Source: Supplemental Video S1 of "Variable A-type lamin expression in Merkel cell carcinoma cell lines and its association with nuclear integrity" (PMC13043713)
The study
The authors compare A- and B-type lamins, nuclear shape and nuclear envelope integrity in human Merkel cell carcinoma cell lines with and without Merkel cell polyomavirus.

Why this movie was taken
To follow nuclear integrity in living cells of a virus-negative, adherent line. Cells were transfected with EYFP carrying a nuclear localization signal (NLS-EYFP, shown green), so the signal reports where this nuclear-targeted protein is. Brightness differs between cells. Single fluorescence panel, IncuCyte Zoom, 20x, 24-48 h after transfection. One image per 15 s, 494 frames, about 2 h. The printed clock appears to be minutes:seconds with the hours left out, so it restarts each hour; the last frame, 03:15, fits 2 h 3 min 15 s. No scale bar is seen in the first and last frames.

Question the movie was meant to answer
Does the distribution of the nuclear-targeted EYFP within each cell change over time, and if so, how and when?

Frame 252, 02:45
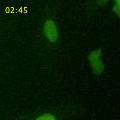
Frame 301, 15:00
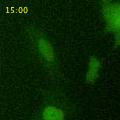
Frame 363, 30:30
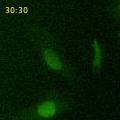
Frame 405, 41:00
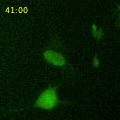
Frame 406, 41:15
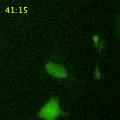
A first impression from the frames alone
A nucleus-free body stays motile for over an hour while holding a nuclear-targeted protein. Seen: the process tip brightens by about 51:30 and its tether was last seen near 54:15. The body then spreads, forks, lengthens and shortens with no nuclear peak until the end. Inference: if continuous with the parent, its NLS-EYFP should drain toward the refilling nuclei, so retained reporter supports a detached or nearly isolated cytoplasmic fragment, perhaps loaded during a parental spill. Its signal appears smaller late, so slow drainage through an unseen thread, bleaching or thickness change remain possible. Such fragments could carry spilled nuclear proteins away from a ruptured cell.

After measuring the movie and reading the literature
Ruptured-nucleus tumour cell leaves a shape-changing fragment
In one filmed event, a cancer cell whose nuclei repeatedly leak leaves behind a piece with no visible nucleus that loses its visible link to the cell, keeps changing shape for over an hour and keeps over half of a fluorescent protein meant for the nucleus.

This is one event in one cell, absent from the three other movies, of which only one is a fair comparison. Severing, lack of DNA and active motility could not be tested with the labels available, and the parent is out of view when the fragment fills.

What is seen: a bright tumour cell with two nuclei, which repeatedly leak a nuclear-targeted fluorescent protein, draws back and leaves a swollen tip on a thin thread. Over 6-7 min the tip's signal rises about five-fold in a fixed box, while an empty box and the middle nucleus do not rise. The thread then fades into the body. By about 56 min its signal equals the control side, although the same measurement had detected a much dimmer thread earlier. When the parent side comes back into view, at least 9 pixels of dark gap separate the two, with no bridge. The body has no nucleus-like peak, against a clear one in a neighbouring cell. For over an hour it spreads, forks, lengthens from about 28 to 67 pixels, beads and partly gathers again. Net crawling was not measured, because position jumps are shared with other cells.

What is inferred: that it is cut off. The thread and gap tests support this, and I put it at 78%. The first reader's argument from retained signal is weaker. About 55-60% remains, but two of three tethered windows also show no loss, so a link need not drain the tip. The signal even rose about 20% after the thread vanished, and fell quickly near frames 300-316 for no visible reason. The later loss exceeds that of the neighbouring cell (44% against 18%). Thickness or focus may explain these changes.

That a nuclear spill filled the fragment is only a possibility, about 40%. The parent has cytoplasmic signal even when its nuclei are bright, so ordinary cytoplasm would serve.

The paper's Figure 7 shows the tip, thread and body without comment; the passages read discuss only ruptures. Figure 8 shows no such body. Supplemental Figure S10 could not be opened.

The nearest known result is the blebbisome, which forms by one retraction, hangs on a nanotube, is severed and moves without a nucleus. It blebs continuously and is poor in nuclear protein, whereas this body mainly spreads and beads. A review suggests nuclear leakage as a source of nuclear proteins in other large vesicles. What is left as new is a single filmed fragment carrying a nuclear-targeted reporter from a cell with leaking nuclei.

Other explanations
1) Still joined by a thread below detection (about 20%). For: post-release rise and slow loss; after frame 250 the body's own elongation spoils the averaged thread test. Against: thread test at 226-246 and gap test at 250-360.
2) Filled by ordinary cytoplasm of a strongly expressing cell, no spill (about 55-60%). For: the parent shows cytoplasmic signal even when its nuclei are bright. Against: the rise is abrupt and the parent does rupture when visible. Not decided.
3) Rise is contraction or focus only (about 15%). For: wide-field, part of the process off frame. Against: fixed-box sum and area rise together.
4) Small cell with its own nucleus (about 4%). Against: origin from the process, no peak, beading.
5) Dying debris or passive retraction fibre (about 8%). For: dwindling area, beading, falling signal. Against: repeated extension and gathering for over an hour.
6) Display or stage artefact (under 3%).

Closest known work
Nearest, opened: PMC11906356, blebbisomes. Same: one retraction event, membrane nanotube, severing, independent motility, no nucleus, up to 20 um, normal and cancer cells. Differs: continuous blebbing; much less nuclear protein than cells; no NLS reporter or nuclear rupture in the passages read. Left as new: one filmed fragment carrying a nuclear-targeted reporter away from a cell with leaking nuclei.
PMC12905855 (opened), review: blebbisomes lack nuclear proteins; some large vesicles carry histones and lamin A/C, perhaps by nuclear leakage.
PMC12376581 (opened; abstract): shear-shed nucleus-free tumour fragments.
Abstracts only: PMC7500557 (nucleus may be dispensable for 1D/2D migration), PMC13419584 (neutrophil cytoplasts), PMC4962089 (repeated ruptures in lamin A/C-deficient cells).

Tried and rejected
Tethered-versus-released loss as proof of isolation: demoted, since two of three tethered windows show no loss. Brief recontact with the parent as the cause of the loss at 300-316: no visible support, gap at least 9 px and no bridge. Centroid speed: rejected, shared jumps. First segmentation with regional background: replaced by local annulus and fixed box. Near-zero sums in a check at frames 200-213, 446, 470, 491 and a few late ones in a check are segmentation failures. The averaged thread test after frame 250 is confounded by the body's own length, and that script stopped early; its remaining parts were rerun in a check. Parent's fading edge signal as a comparison: not used, it may just leave the frame. Searches found no paper joining nuclear rupture to motile nucleus-free fragments.

